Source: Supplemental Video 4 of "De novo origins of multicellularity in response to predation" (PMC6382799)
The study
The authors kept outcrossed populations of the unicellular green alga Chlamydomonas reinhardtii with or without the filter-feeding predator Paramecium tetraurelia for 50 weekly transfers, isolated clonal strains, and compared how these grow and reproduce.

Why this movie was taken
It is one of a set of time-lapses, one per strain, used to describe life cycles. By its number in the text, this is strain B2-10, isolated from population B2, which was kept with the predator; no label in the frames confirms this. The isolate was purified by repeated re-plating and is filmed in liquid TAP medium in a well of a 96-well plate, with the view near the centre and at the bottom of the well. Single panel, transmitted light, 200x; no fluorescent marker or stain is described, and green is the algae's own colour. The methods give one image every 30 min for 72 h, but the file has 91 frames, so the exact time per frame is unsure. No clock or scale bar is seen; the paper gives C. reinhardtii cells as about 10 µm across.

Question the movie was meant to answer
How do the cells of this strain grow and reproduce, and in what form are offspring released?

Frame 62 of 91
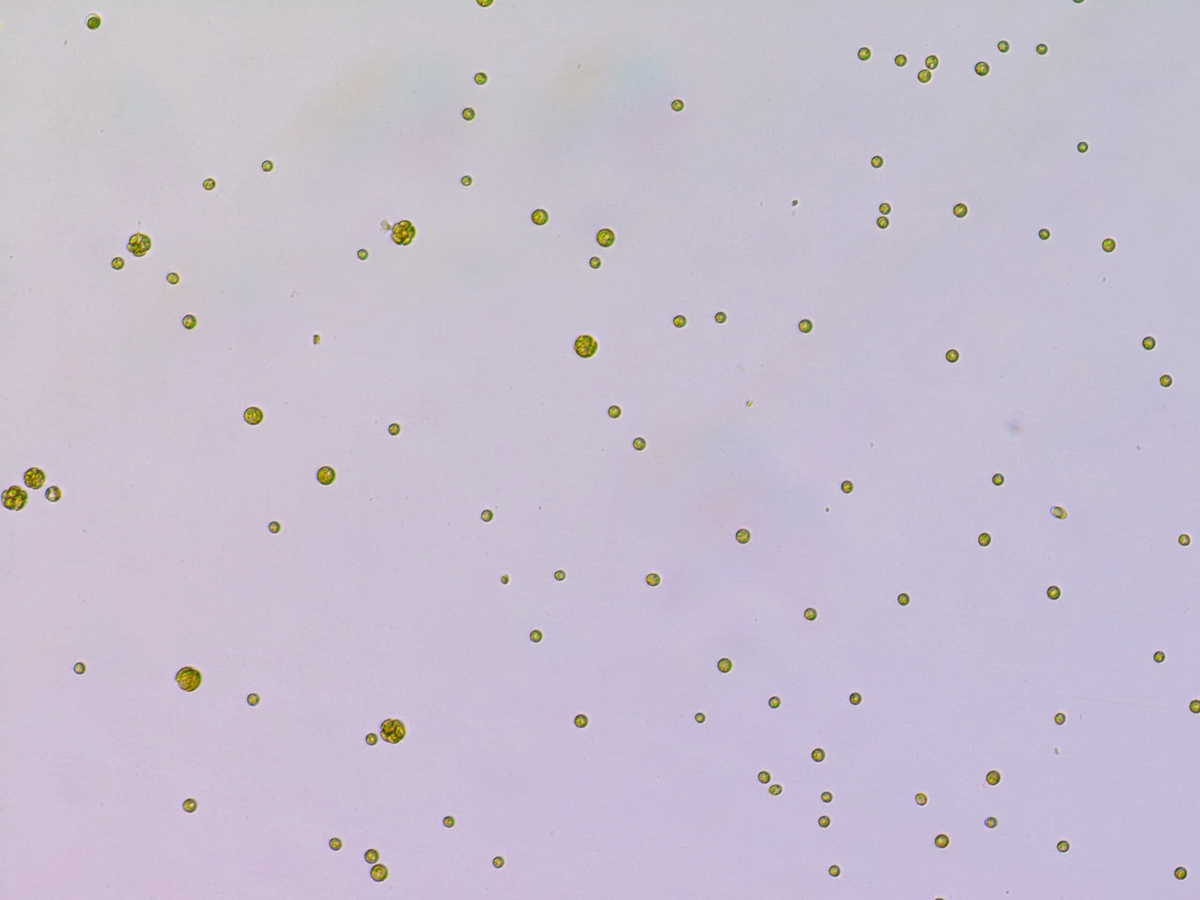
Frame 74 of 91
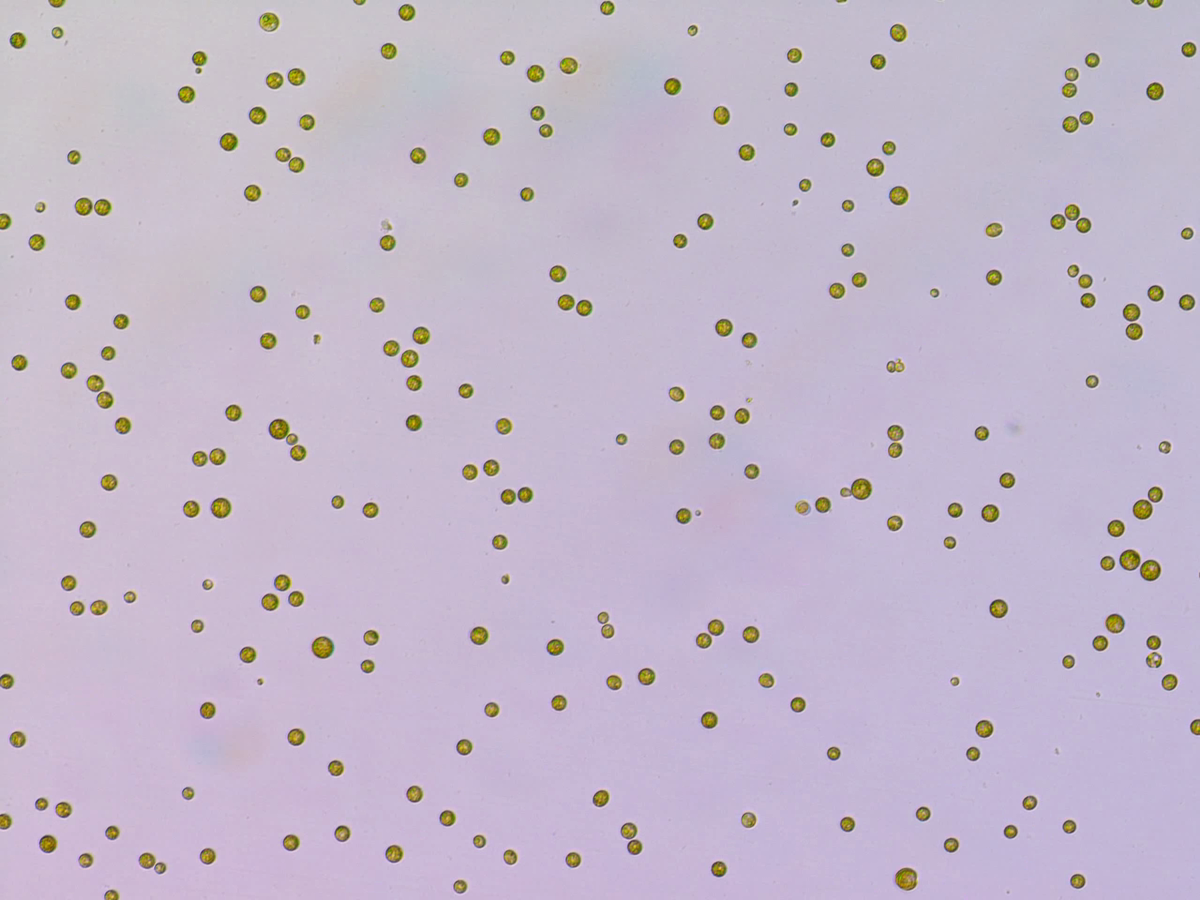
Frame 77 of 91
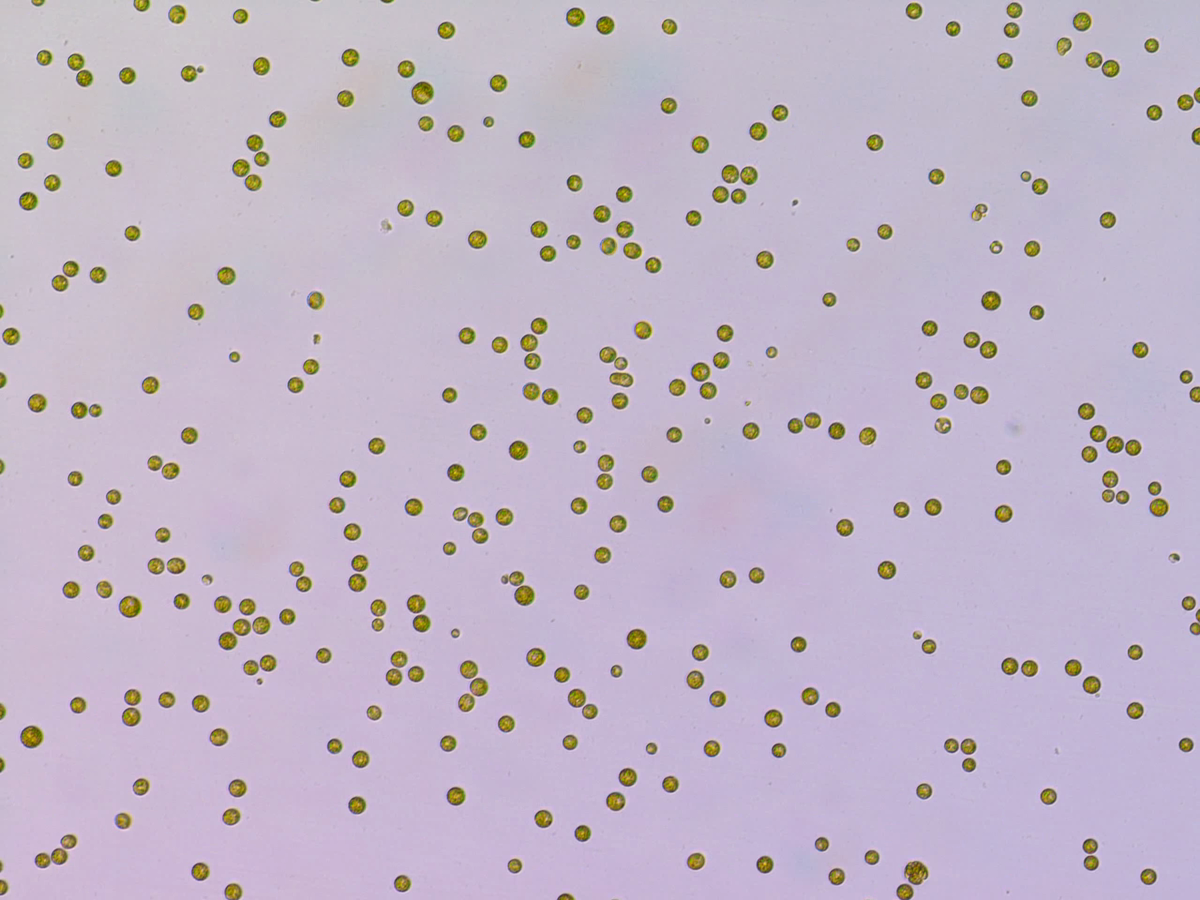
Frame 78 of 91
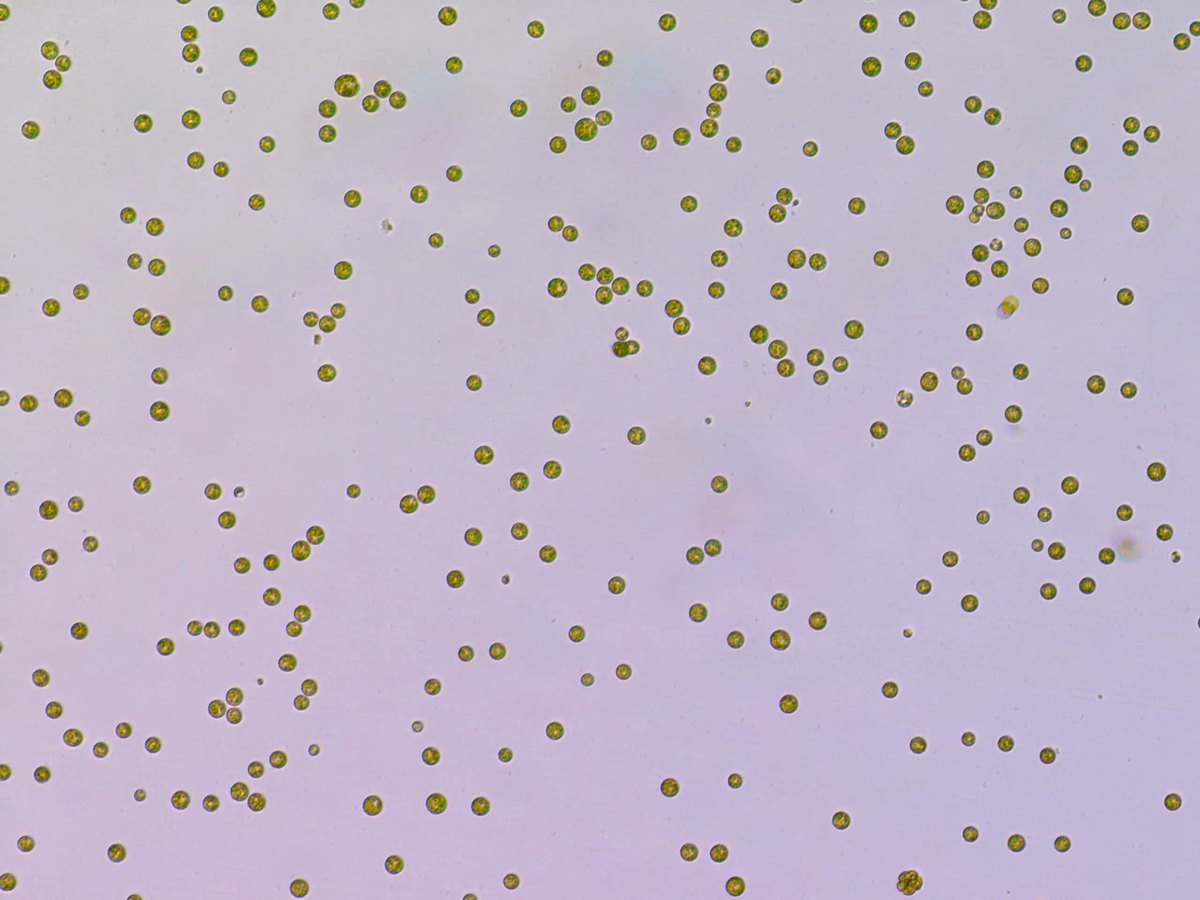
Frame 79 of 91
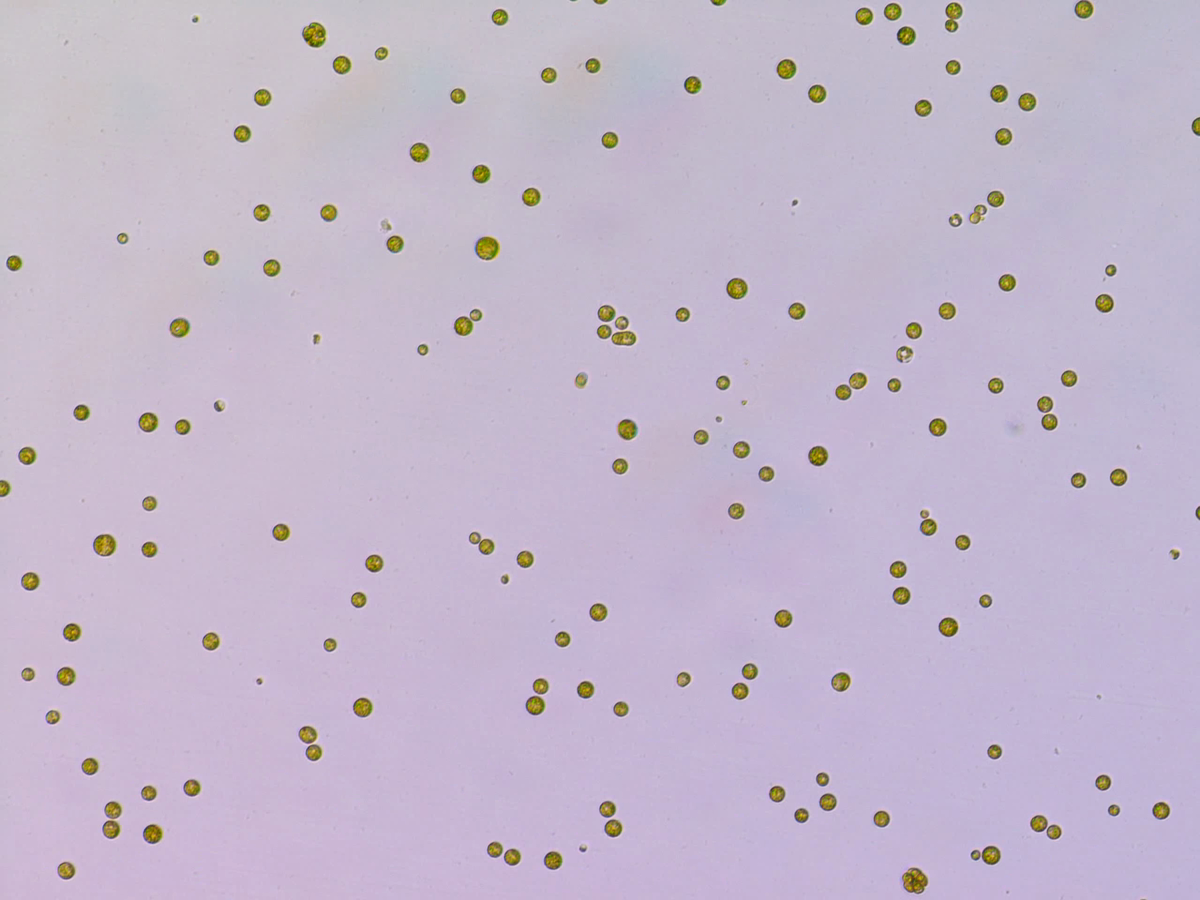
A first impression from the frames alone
Compact 2x2 squares of four newborn-sized cells, possibly one group moving as a unit. Seen: a tight square of four equal, rounded, small cells in frame 70 and a matching one at a distant site in frame 71, with none found in frame 72. Most third-round mothers have not begun dividing at this point, and no four-lobed mother was noted at either site. Inference: four sisters may stay attached after leaving the mother outline and swim or drift together, a short-lived planar foursome in a strain that otherwise appears to release single cells. It could be a weak remnant of group formation. Two separate slow broods, or chance neighbours, remain possible.

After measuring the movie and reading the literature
Brief four-cell squares in a single-celled alga
In an alga scored as releasing only single cells, a tight square of four small cells appears in one frame and a similar one appears elsewhere in the next; they are probably sisters that had not yet come apart, but whether this is one group that moved or two broods cannot be told.

What cannot be tested comes first. The squares are seen once each, 30-48 min apart, with no flagella or wall resolved. Whether they are one group, and whether it swam, is not shown.

Chlamydomonas divides inside the mother wall and normally lets out single swimmers. The first reader saw two tight squares of four small cells in frames 70 and 71 and suggested one group of sisters moving as a unit.

The squares are there, 2 in 91 frames. Each has four rounded cells in contact, no gap at the centre and no visible mother outline. Areas are 440 and 449 px, about 278 px apart. Neither site has the square one frame before or after. Of 115 lobed candidates these two are the only flat squares of rounded small cells. Random placement gave none in 1,500 runs, and frames are not duplicated. Late-separating sisters are the likely identity, by inference.

The step to one moving group is weaker. In its favour, the squares match and fall in adjacent frames, and most divided mothers viewed stay nearly in place for several frames. Against it, a last check found other brief groups in the same movie: a loose trio at frame 59, a small clump at frame 90, and a loose group for one frame (64) where a many-celled mother had been. A cell that looks divided in four appears only at frame 56, and a divided mother arrives suddenly at frame 79. I therefore lowered one group to about 0.40 and put two broods at about 0.45.

The evolutionary reading fails. Groups of about four occur in 3 of 3 other movies measured in part, including the control K1-01, and one-frame clumps in 2 of 3. Grouping in B2-10 as a result of predation is not shown.

The paper plots all 158 B2-10 propagules as single cells, but its Methods wait four frames after separation begins, so a foursome lasting one or two frames would count as singles. Fig. 3 already gives this strain a median of two cells per cluster in 4 of 5 replicates. A companion paper finds evolved colonies largely immobile; what is left as new is only the two squares themselves.

Verdict: real feature, most likely ordinary slow separation of sisters; low interest. One image per minute with flagella visible would decide.

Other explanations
1) Two separate late broods, each landing or hatching and dispersing within a frame: about 0.45, slightly ahead of one group seen twice (0.40). For: one-frame groups at frames 59 and 90, one brood remnant at 64, sudden divided mother at 79; one-frame clumps in 2 of 3 other movies. Against: the two clearest squares fall in adjacent frames and match in area.
2) Four cells still inside a clear mother wall, whether one mother or two: not an extra share; it cuts across both cases above. For: wall below resolution; possible moving divided cell at frame 56. Against: deep notches and rounded cells.
3) Non-sister cells meeting or sticking: about 0.13. For: not covered by the random-placement test. Against: equal size, 2x2 packing.
4) Pure chance overlap: under 0.02; 0 of 1,500.
5) Repeated or spliced frame, compression: under 0.01; frame differences 4-10 grey levels in frames 66-76, none near zero, cells move while debris stays.
6) Germinating zygote: very unlikely in a clonal isolate in growth medium (established knowledge, not tested).

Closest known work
Nearest opened: PMC6382799 (source). Same strain and movie; describes transient divided groups and slow separation. New here: only that two tight wall-less-looking squares are visible in frames 70 and 71 of a strain plotted as all singles.
PMC5790280 (opened, passages): evolved multicellular strains of the same alga are largely immobile as colonies. Differs: a foursome moving as a unit would contrast, but movement as a unit is not shown here.
PMC5607191 (opened, passages): fap265 mutants fail to hatch properly and form unhatched clumps. Differs: a mutant with about 16 cells held in the mother wall.
Titles and openings only: PMC7616084 (Gonium motility), PMC6124120 (genetics of evolved multicellularity).

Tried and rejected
Peak-splitting segmentation merged each square into one object; replaced by an outline-harmonic detector that finds both. Automatic nearest-large-object displacement (median 35 px) mixes in undivided cells; hand-viewed strips (12 seeds, two of them the same mother by eye) were used instead. The strips do not all support immobility: the seeds at frames 64 and 90 are not followed in place. The partner test is also loose: 312 of 374 with a partner includes undivided cells and wrong partners, so it gives no persistence rate for divided mothers. The first control run gave no output and was redone on shorter spans. Detector hits at harmonic above 0.1 (3 in K1-01, 1 in B5-06, 24 in B2-01 over a wider area range) are not counts of true foursomes. Towing by the larger cell beside each square was considered; areas 264 and 221 px differ and a neighbour that close is expected about 30% of the time per frame (inference from density).

